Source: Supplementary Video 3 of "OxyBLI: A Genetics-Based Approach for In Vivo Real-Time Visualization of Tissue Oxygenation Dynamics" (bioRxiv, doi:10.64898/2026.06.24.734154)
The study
The authors use the oxygen dependence of a luciferase reaction (Akaluc with its substrate AkaLumine) to follow oxygen levels inside chosen cells of living mice and rats while breathing or circulation is altered.

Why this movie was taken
It shows the imaging behind one rat experiment (Fig. 4D). An AAV drives Venus-Akaluc in neurons of the right striatum. The rat, given AkaLumine-HCl intraperitoneally, is under isoflurane, mechanically ventilated, with the scalp opened, and its head is imaged. Top panel: bioluminescence in greyscale, brighter meaning more light, read as cellular oxygen level (COL). Bottom panel: COL (red) against time in minutes; the whole trace is drawn from the start, and a yellow dot probably marks the current time. Printed text gives the inspired oxygen fraction (FiO2) and a clock, 00:00:00 to 00:54:54. The protocol uses FiO2 0.21 as baseline, with 10-min periods at 1.0, 0.1 and 1.0. Camera rate 1 frame per second; no scale bar.

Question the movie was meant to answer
Does the striatal signal change when inspired oxygen is changed, and with what size and time course?

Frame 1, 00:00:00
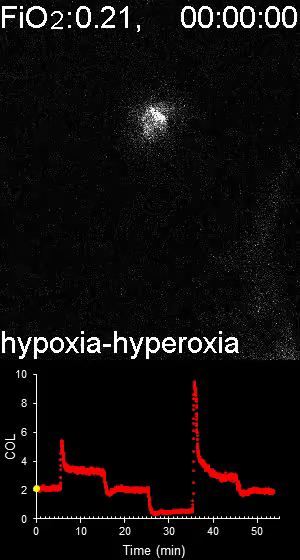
Neurons of the right striatum, transduced by AAV, make Venus-Akaluc, a luciferase that consumes oxygen and ATP as it oxidises AkaLumine and emits red-shifted light that can escape through brain and skull. If substrate and ATP stay adequate, the light output follows the oxygen inside these neurons. That level is a balance: lungs load haemoglobin, blood flow carries oxygen to striatal capillaries, it diffuses into the cells, and mitochondria consume it. Mechanical ventilation fixes breathing effort, so changing FiO2 tests the remaining chain of arterial oxygen content, cerebral blood flow and neuronal consumption. Isoflurane matters here because, in other work, it dilates cerebral vessels and lowers neuronal metabolism.

At FiO2 0.21 the neurons are already glowing as one compact patch, brightest in its core and fading outward, as expected from a local injection whose light scatters through tissue; single cells cannot be resolved. The marker sits at a COL of about 2, on a flat opening stretch of the trace, so supply and consumption appear balanced, with room for the signal to move either way. A faint, diffuse glow away from the patch is probably background from other tissue, perhaps substrate-derived light, rather than striatal neurons.

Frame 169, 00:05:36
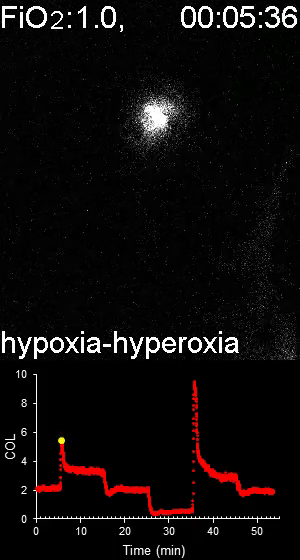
The striatal neurons have just received a surge of oxygen. COL held near 2.1 through five minutes of air, so supply and consumption were balanced and substrate was not visibly running down. The gas switched to FiO2 1.0 at 5:00. COL stayed flat for about 18 seconds, probably while the ventilator circuit and lungs filled, then climbed to about 5.4 in the next 18, too fast for new luciferase synthesis. Haemoglobin is usually nearly saturated in air, so the gain probably comes largely from dissolved oxygen raising arterial PO2 and steepening diffusion from capillaries into neurons.

The patch brightens unevenly. The part holding its core rises almost threefold and clips to white, whereas the flank beside it rises only about 1.5-fold. Flank cells may already hold more oxygen, or some of that light may come from an oxygen-insensitive source. The distant glow does not brighten, which argues against a rise in camera gain and supports its being background.

The marker sits on a sharp peak. Perhaps oxygen arrives before hyperoxic vasoconstriction trims blood flow, or the enzyme briefly burns accumulated local AkaLumine; light alone cannot separate these.

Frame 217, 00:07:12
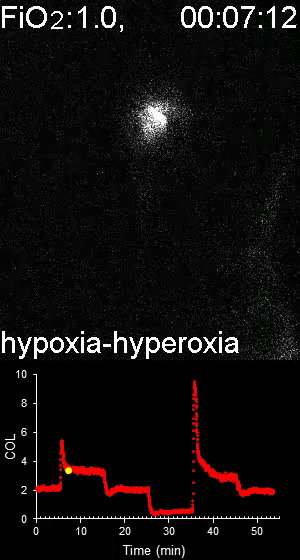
The striatal neurons are settling to a new, higher oxygen balance while the rat still breathes pure oxygen. COL falls from about 5.4 to 3.4, with roughly half the excess lost in the first 20 to 25 seconds and the decline then slowing, yet it stays about 1.6 times the air baseline. Nearly all the loss is in the part of the patch holding the core, which dims by about a third; the flank fades by under a tenth.

Because FiO2 has not changed, something downstream of the lungs is probably trimming the surge. In other work hyperoxia constricts brain capillaries enough to cut flow by an estimated 25% (PMC9580167). Alternatively, Akaluc may have used up local AkaLumine faster than blood resupplied it. In this study's detached mouse auricle, which has no circulation, pure oxygen raised the light without a sharp early peak, and it then sagged only about a tenth over minutes. That favours the vessels, though heart muscle oxygenated from its surface responds more slowly and is an imperfect control. The first peak may still overstate the lasting rise in oxygen.

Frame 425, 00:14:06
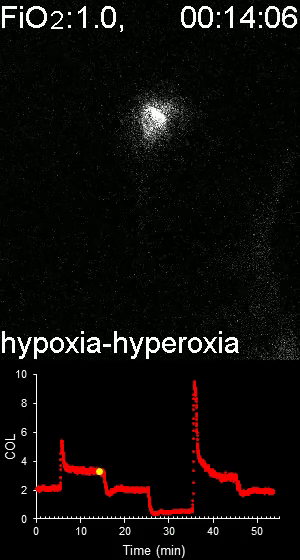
The striatal neurons hold a raised oxygen balance for about seven more minutes of pure oxygen, with only a slow sag. COL drifts from about 3.4 to 3.2, a loss of about 1% per minute that is small beside the point-to-point scatter but consistent across the interval. The patch keeps its place and bright core. Whatever trimmed the first surge had largely finished by the start of this interval.

The near-steadiness narrows the substrate explanation. If AkaLumine resupply alone limited the reaction, light should have sunk back toward the air level of 2; instead Akaluc sustains more than 1.5 times that output, so oxygen probably still sets much of the rate. The sag is confined to the part of the patch holding the core, while the less responsive flank stays level, so a general loss of AkaLumine explains it poorly. A new vascular steady state, in which slowly tightening vessels carry less blood at higher arterial PO2, fits better, but the movie measures neither blood flow nor substrate.

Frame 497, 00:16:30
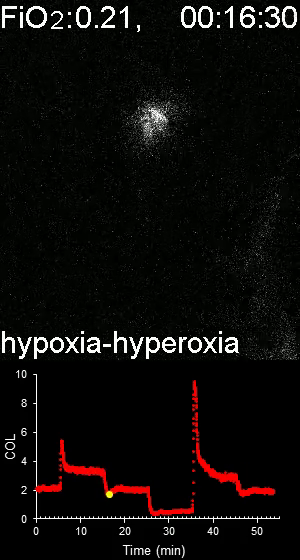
The striatal neurons lose their extra oxygen once the rat returns to air, and briefly end up with less light than before hyperoxia. The gas switches at 15:00; COL stays near 3.1 for about 12 seconds, is 2.9 at 15:18, drops to 2.1 by 15:42, then slows to about 1.7 at 16:30, some 15 to 20% below the first air baseline. The fast part probably reflects oxygen washing out of lungs and blood, with mitochondria consuming what little remains dissolved in tissue. The clipped core breaks up, while the distant glow changes little.

The undershoot suggests that whatever trimmed the first surge outlasts the pure oxygen. Only the oxygen-responsive part of the patch dips below its air level; the flank merely returns to its own. Vessels still constricted would deliver less blood at ordinary arterial PO2, making neurons truly lower in oxygen, and would spare a flank that responds weakly to oxygen. An AkaLumine pool drawn down during hyperoxia would also dim Akaluc, but only if the loss were confined to the brighter neurons. The flank therefore leans the reading toward blood flow without settling it.

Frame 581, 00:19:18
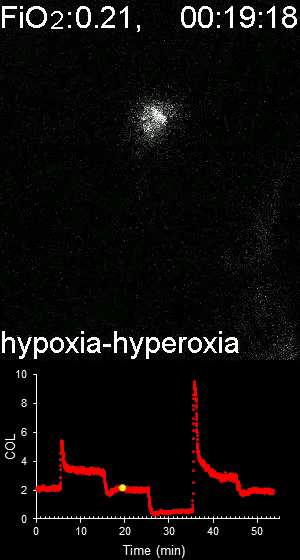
The striatal neurons climb out of the undershoot and settle back at their original air balance. With FiO2 held at 0.21, COL rises from about 1.7 to 2.0 within the first 30 seconds, reaches about 2.1 by 17:54, and then stays there within the scatter of the trace. The patch regains a brighter core in place, while the distant glow shows no matching rise.

Because inspired oxygen did not change, the recovery probably comes from downstream of the lungs. Constricted vessels may be relaxing and restoring blood flow, or AkaLumine may be refilling the neurons now that Akaluc burns it more slowly. Both could act within a minute or two, so the timing does not separate them.

The return to baseline shows that ten minutes of pure oxygen left no lasting loss of light output. That argues against appreciable enzyme inactivation, neuronal damage or progressive whole-body substrate depletion, and makes the baseline a usable reference for later oxygen changes.

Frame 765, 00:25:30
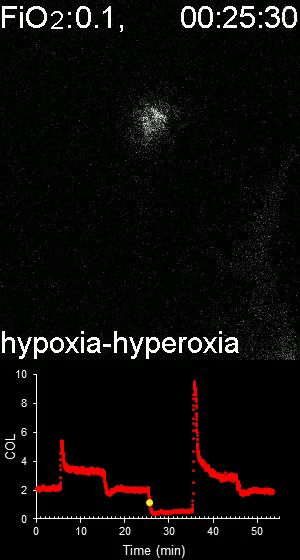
The striatal neurons are now losing oxygen faster than blood can replace it. Through the last minutes of air COL sagged slightly, from about 2.1 to just under 2.0. The gas went to FiO2 0.1 at 25:00, and after about 12 to 18 seconds, the same delay as at the earlier switches, COL began to drop steeply. It is already near 1.1, roughly half, only 30 seconds after the switch, and the marker is still on the slope. The part of the patch holding the bright core halves too, but the flank loses only about a fifth. The distant glow persists, so a general loss of camera sensitivity is unlikely.

Hyperoxia mostly added dissolved oxygen, but 10% oxygen probably pulls arterial PO2 onto the steep part of the haemoglobin curve, cutting the bound oxygen too. Brain tissue stores very little, so mitochondria can drain it within seconds. Any hypoxic vasodilation has not prevented the fall, perhaps partly because isoflurane had already dilated the vessels. Substrate depletion fits poorly, because a slower Akaluc reaction spares AkaLumine; falling ATP could contribute if hypoxia becomes severe.

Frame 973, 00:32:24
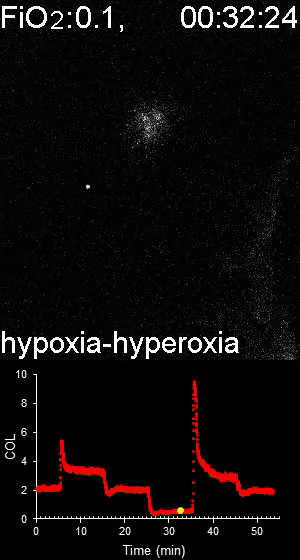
The striatal neurons settle onto a low oxygen balance under FiO2 0.1, then recover a little. COL finishes its fall from about 1.1 to 0.36 by 26:18, under a fifth of the air level, then creeps up to about 0.5 by 32:24. Halving inspired oxygen thus cuts the trace far more than half, as expected if haemoglobin unloads heavily while mitochondria keep consuming.

The patch does not dim as one. The part that held the bright core falls to about a fifth of its air level, matching COL, whereas the flank keeps almost two thirds, and a sharp boundary divides them. Both parts were similarly bright in air, so display limits do not explain this. Flank neurons may be better supplied, or some flank light may not depend on oxygen.

The creep exceeds the scatter and amounts to about a third of the lowest level. In this study's mouse brains hypoxic light also dips and then partly recovers. In sheep under isoflurane, subcortical blood flow climbs steadily through ten minutes of hypoxia (PMC5973577), so slow vasodilation is a good candidate. AkaLumine accumulating while Akaluc runs slowly would look the same, and would predict an exaggerated flash when oxygen returns.

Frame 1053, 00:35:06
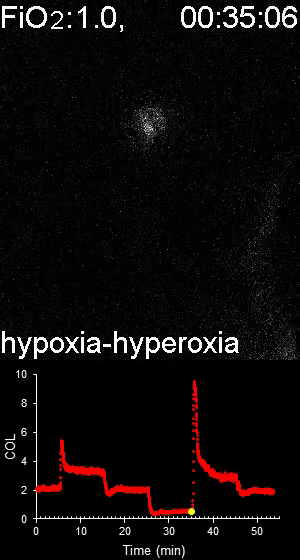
The striatal neurons keep creeping upward to the end of the low-oxygen period, and have not yet visibly responded to the return of pure oxygen. COL averages about 0.53, against 0.48 over the preceding couple of minutes, and the dim patch keeps its place. FiO2 switches to 1.0 at 35:00, so the neurons are only 6 seconds into the new gas. The lag is expected: fresh gas must clear the ventilator circuit and lungs, then blood must carry it to striatal capillaries before it reaches Akaluc, and earlier switches took about 18 seconds.

The slow rise has therefore continued through most of the ten minutes, which fits slowly improving blood flow and argues against gradual ATP or circulatory failure. It also fits spared AkaLumine building up, though the flank of the patch shows no matching rise, so a pool growing everywhere is less likely. Reoxygenation will test that, although hypoxia-dilated vessels could also exaggerate the first surge.

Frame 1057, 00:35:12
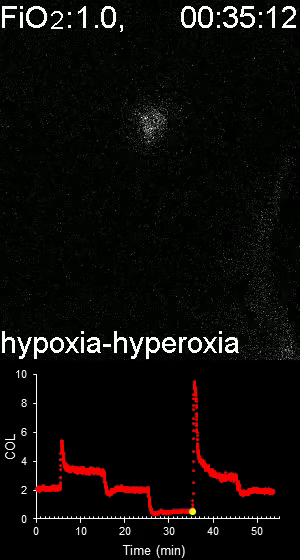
The striatal neurons are still at their hypoxic balance, with no response to pure oxygen that stands out. COL remains near 0.5 six seconds on, and the patch differs only by the grain and flicker seen between neighbouring frames.

The neurons are now 12 seconds behind the displayed FiO2 change. That is no longer than the delay at the earlier switches, including the one from air to pure oxygen, so hypoxia has not visibly added to it. A rat's blood travels from lung to brain within a few seconds, so most of the delay is probably gas replacement in the ventilator circuit and lungs. Desaturated haemoglobin reloading, or oxygen-starved mitochondria consuming early deliveries, could lengthen it, but nothing yet shows that they do.

The marker sits at the foot of the pre-drawn upstroke, so the lag is nearly over. This interval cannot yet test whether spared AkaLumine or dilated vessels will enlarge the surge.

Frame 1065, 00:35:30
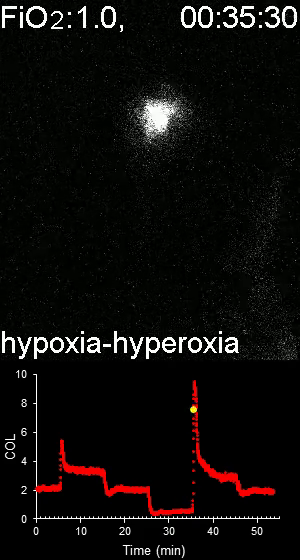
The striatal neurons are flooding with oxygen after hypoxia, and their light is still climbing. COL edges from about 0.5 to 0.8 in six seconds, then jumps to 4.0 and 7.6 over the next twelve, roughly a fifteenfold rise. The first lift comes 18 seconds after the gas change, no later than when pure oxygen followed air. Gas transit therefore seems to set the delay, and refilling of haemoglobin and starved mitochondria adds nothing visible to it.

Light already exceeds the first hyperoxic peak of 5.4 on the same inspired gas, so arterial oxygen alone probably does not explain it. Vessels dilated by hypoxia could be delivering more blood, or AkaLumine spared during hypoxia could be burning in a flash. Both were anticipated, and both may act together, so 7.6 need not mean proportionally higher oxygen.

The response is strongly uneven. The part of the patch that dimmed most in hypoxia now rises more than tenfold and forms the clipped core, while the flank only doubles, so the bright centre shifts away from the flank. The distant glow barely changes.

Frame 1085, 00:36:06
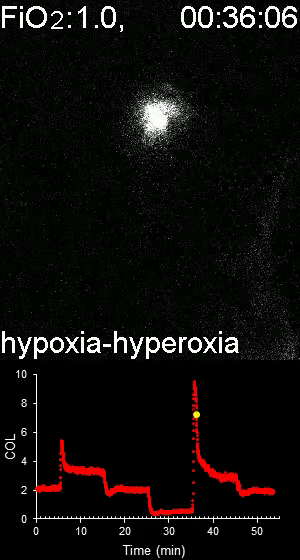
The striatal neurons pass the crest of their reoxygenation surge and begin to lose the excess, although the rat still breathes pure oxygen. COL climbs from 7.6 to about 9.3 by 35:42, stays above 9.0 until 35:54, then falls faster and faster to 7.2. The crest is about 4.5 times the air baseline and 1.7 times the first hyperoxic peak. The distant glow shows no matching rise and fall.

Hypoxia-dilated vessels may have kept delivering oxygen-rich blood before constricting. In sheep given pure oxygen after hypoxia, subcortical blood flow peaks near twice its baseline (PMC5973577). A spared AkaLumine pool could do the same if it kept Akaluc fast until it ran low. In this study's detached mouse auricle, however, pure oxygen after hypoxia raised the light to a plateau without a flash, so spared substrate without circulation did not make a crest there. The comparison favours the vessels but does not settle it.

The surge belongs mainly to the oxygen-responsive part of the patch, far above its first peak; the flank only slightly exceeds its own. The offset of the clipped core therefore reflects a real difference in response, beyond any effect of the display limit.

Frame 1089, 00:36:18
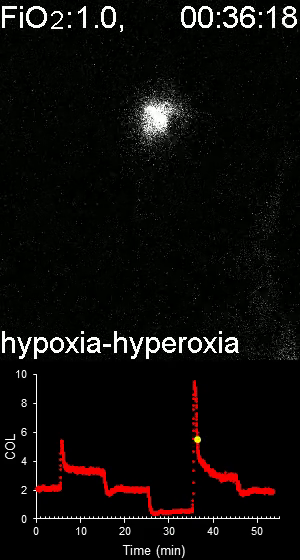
The striatal neurons keep losing their reoxygenation excess on unchanged pure oxygen, but the loss has begun to slow. COL drops from 7.2 to 6.2 in six seconds, then only to 5.5 in the next six, so the accelerating fall just after the crest has turned into a relaxation toward a lower balance. The clipped core narrows in place as its weaker shoulder fades below the display limit, while the distant glow changes little beyond flicker.

A slowing decay fits AkaLumine burn-off, because Akaluc turns over less as the local pool shrinks and blood partly resupplies it. It also fits hypoxia-dilated vessels regaining tone as adenosine and other dilators probably wash out. Reviving mitochondrial respiration could add to the fall by consuming more oxygen.

Light has now sunk to about the first hyperoxic peak of 5.4, yet it is still falling, so that level is no fixed ceiling or resting point for pure oxygen.

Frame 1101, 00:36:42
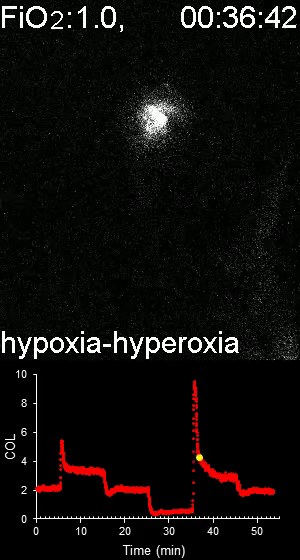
The striatal neurons have shed most of their reoxygenation excess and are passing from fast to slow relaxation, still on pure oxygen. COL drops from 5.5 to 4.9 in six seconds, then in ever smaller steps through 4.6 and 4.4 to about 4.25. The clipped core thins in place, while the distant glow only flickers.

The light is now about twice the air baseline but still nearly 30% above the first hyperoxic plateau of 3.3. Measured against that plateau, some 85% of the crest's excess is gone within a minute, so the marker's position at a bend in the trace suggests a slower process controls the remainder. Vessels may have regained most of their tone quickly, with lingering acid or adenosine keeping some extra flow. Alternatively, Akaluc may have burned the AkaLumine spared inside the neurons, and now draws on extra substrate returning slowly from surrounding tissue. Each could produce two phases, so the bend does not choose between them.

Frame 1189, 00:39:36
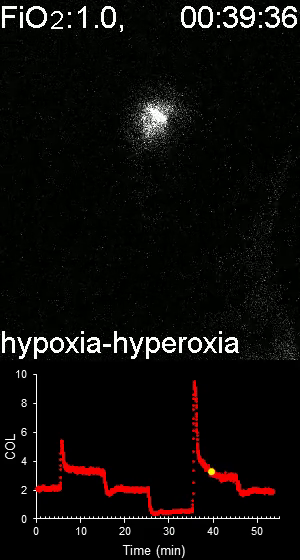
The striatal neurons shed the rest of their reoxygenation excess slowly, on unchanged pure oxygen. COL eases from about 4.25 to 3.5 in the first 85 seconds, then only to 3.3 over the last 90, whereas the minute before removed about 5 units. This supports a second, slower process behind the bend. The clipped core shrinks in place, while the distant glow shows no matching decline.

Light has now reached the first hyperoxic plateau, about 1.6 times the air baseline, but took over four minutes to do so, against roughly a minute and a half the first time. The preceding hypoxia therefore left something that clears over minutes. Lactate and acid, probably built up when mitochondria lacked oxygen, could have kept vessels partly dilated until washed out. AkaLumine spared in surrounding tissue could equally have kept feeding Akaluc until it ran down.

Matching the earlier plateau does not prove that oxygen is the same, because blood flow and substrate may both differ, and the decline may not be finished.

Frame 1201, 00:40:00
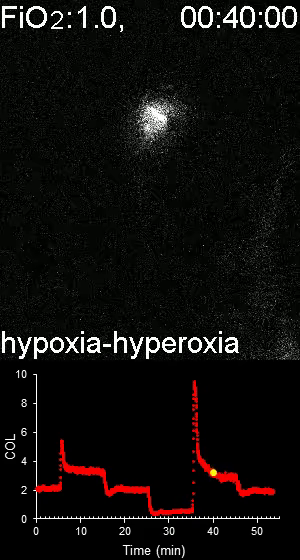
The striatal neurons show no change in oxygen balance that stands out over these 24 seconds of pure oxygen. COL moves between about 3.1 and 3.4 and ends near 3.2, and the patch and its clipped core vary only by flicker, as does the distant glow.

This stillness does not mean that the slow relaxation has ended. At the pace of the preceding 90 seconds, COL would lose only about 0.05 here, well inside the scatter, and the marker still sits on a gently falling stretch of the trace. What the interval does exclude is any further fast event, such as a second wave of vessel constriction or an abrupt loss of AkaLumine supply. The neurons are therefore probably still easing down as hypoxia's after-effects clear, whether those are residual vasodilation or spared substrate.

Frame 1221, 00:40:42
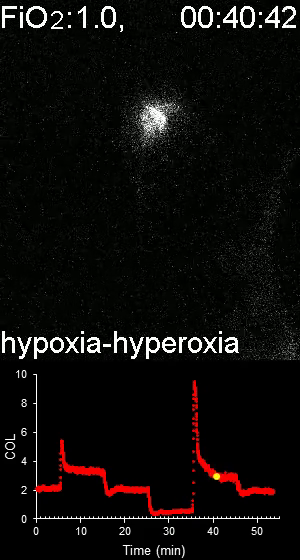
The striatal neurons ease slightly below their first hyperoxic balance, although the rat still breathes pure oxygen. COL now moves between about 2.9 and 3.1 and ends near 2.95, roughly 10% under the earlier plateau of 3.2 to 3.3 but still about 1.4 times the air baseline. Each step is within the scatter, but the whole interval lies lower than the one before. The distant glow changes only by flicker.

Fading vasodilation or spared AkaLumine could bring the light back to the first plateau, but neither alone explains passing below it. A slow loss predates the hypoxia: the first plateau sagged from 3.4 to 3.2, and the second air period from 2.1 to just under 2.0. Striatal vessels may now carry less blood than in the first hyperoxia; in other work, flow can fall below normal after a hypoxic insult. Alternatively, circulating AkaLumine may be declining, but the flank of the patch has settled at its earlier hyperoxic brightness, which a body-wide decline should have lowered. A return to air would help test this: a general substrate decline should leave that baseline lower too.

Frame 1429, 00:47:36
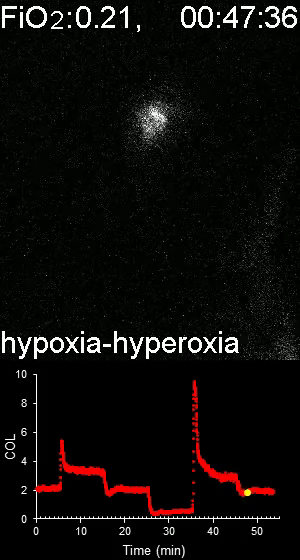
The striatal neurons reach a steady hyperoxic balance, lose their extra oxygen when air returns, and again undershoot before starting to recover. COL stays near 2.8 to 3.0, about 10 to 13% below the first plateau, until just after the switch to FiO2 0.21 at 45:00. It falls to about 2.15 by 45:30, rebounds briefly to 2.5 at 45:36 to 45:42, then sinks to about 1.65 between 46:24 and 46:42 and regains about 1.8 by 47:36. The rebound brightens the patch too, so it is real light; a short rise in blood pressure or a pulse of richer gas could cause it, but nothing here reports which.

The trough resembles the first one, so the undershoot is probably an after-effect of hyperoxia itself and needs no preceding hypoxia. As before, only the oxygen-responsive part of the patch dips, while the flank does not fall below its air level. That suits lingering vasoconstriction better than AkaLumine lost across the whole patch. COL is still below the 2.1 reached at a similar stage of the first recovery, yet it has not clearly settled, so the baseline test remains open.

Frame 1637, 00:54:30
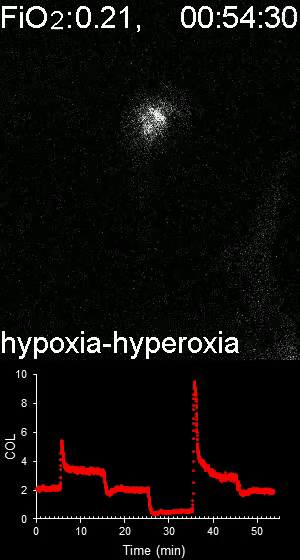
The striatal neurons finish recovering from the second undershoot and settle at an air balance a little below the original. COL rises from about 1.8 to 1.95 by 48:48, then holds near 1.9 until the trace ends soon after 53 minutes. No marker is plotted at 54:30, but the patch keeps its place and brightness within flicker.

This level is about 10% below the first air baseline and 5% below the second, small against single points but clear in the averages. The second hyperoxic plateau was low by a similar fraction, so oxygen still multiplies the light by about 1.5, as if one factor had scaled the whole response. Slowly falling AkaLumine would do that, but the flank of the patch has not faded since the second air period, so a loss confined to the oxygen-responsive part, such as slightly reduced blood flow there, is at least as likely.

Light restored this far argues against substantial loss of transduced neurons or Akaluc from ten minutes of hypoxia. The settled levels track inspired oxygen reversibly, while the surges and undershoots still mix oxygen, blood flow and substrate.

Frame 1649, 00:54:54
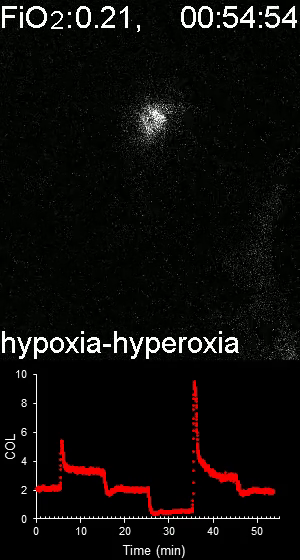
The striatal neurons show no change in these last 24 seconds on air. The patch keeps its place and bright core, varying only in grain as photon counts fluctuate, and the distant glow does likewise. The COL trace has already ended, so the patch alone supports this; it shows no sign of a late oxygen fall or a collapse in AkaLumine supply, though a drift of a few percent would be invisible.

The movie therefore ends with delivery and consumption apparently balanced near the starting level, about 19 minutes after hypoxia. The earlier argument against neuronal loss holds only for this window, because in other work neurons injured by oxygen lack can die hours to days later. Across the run, Akaluc light followed inspired oxygen within about a minute in both directions, but sorting blood flow from substrate in the surges would need a separate measure of each.

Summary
Striatal neurons expressing Venus-Akaluc emit light at a rate set by intracellular oxygen, AkaLumine and ATP. Oxygen reflects arterial content, blood flow and mitochondrial use. In air, COL held near 2.1. After each gas change the neurons responded with a lag of about 12 to 24 seconds. Pure oxygen from 5:00 raised COL to 5.4 by about 5:36; it then relaxed to a plateau sagging from 3.4 to 3.2, probably through vasoconstriction, with local substrate use possible. Back in air, it undershot to 1.7 at 16:30 and recovered to 2.1 by 17:54. At FiO2 0.1 from 25:00, light fell to about 0.36 by 26:18, then crept up to about 0.5. Pure oxygen from 35:00 produced a larger surge, cresting above 9 around 35:42. Most of the excess vanished within a minute; the rest eased over several minutes to about 2.9. Air brought a second undershoot to about 1.65 at 46:24 to 46:42, then about 1.9 from 48:48. The patch is not uniform: the part holding the bright core follows COL, while the flank beside it responds weakly.

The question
Yes, the striatal signal follows inspired oxygen, reversibly and within about a minute or two. Relative to air, settled light was about 1.4 to 1.5 times higher in pure oxygen (14:06, 44:06) and about four times lower at FiO2 0.1 (32:24). Transients reached 2.6 times baseline at 5:36 and about 4.5 times at 35:42. The distant glow does not follow the gas, supporting a local response. These sizes belong to the oxygen-responsive part of the patch; the flank keeps almost two thirds of its light in hypoxia and gains only about a third in settled hyperoxia. The movie answers size and time course of the light clearly, but of oxygen only partly: substrate, ATP and blood flow are unmeasured, the image clips at its brightest, and this is one rat.

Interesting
1. The same pure oxygen gave a much larger surge after hypoxia than after air. Dilated vessels could have flooded neurons with oxygen, or spared AkaLumine could have flashed. In sheep, subcortical flow nearly doubles when pure oxygen follows hypoxia (PMC5973577), and this study's detached mouse auricle, without circulation, shows no flash. Both lean toward blood flow without proving it. Laser Doppler flowmetry with an independent oxygen probe, or continuous AkaLumine infusion, would separate them.

2. Both returns to air undershot to about 1.7, although the preceding surges differed nearly twofold, and only the oxygen-responsive part dipped. Lingering vasoconstriction fits this best, since hyperoxia constricts brain capillaries in other work (PMC9580167), but a locally lowered substrate pool remains possible. Varying hyperoxia duration while measuring flow and oxygen, and testing a vasodilator, would help.

3. Under hypoxia one part of the patch fell to about a fifth and its flank only to about two thirds, across a sharp boundary. The difference is clear; its cause is not. Flank neurons may be better oxygenated, or some flank light may be oxygen-independent. Deoxygenated haemoglobin also absorbs more red light, so blood lying over one part could exaggerate its fall. Histology of Venus, local oxygen probes and an oxygen-independent red light source would test this.

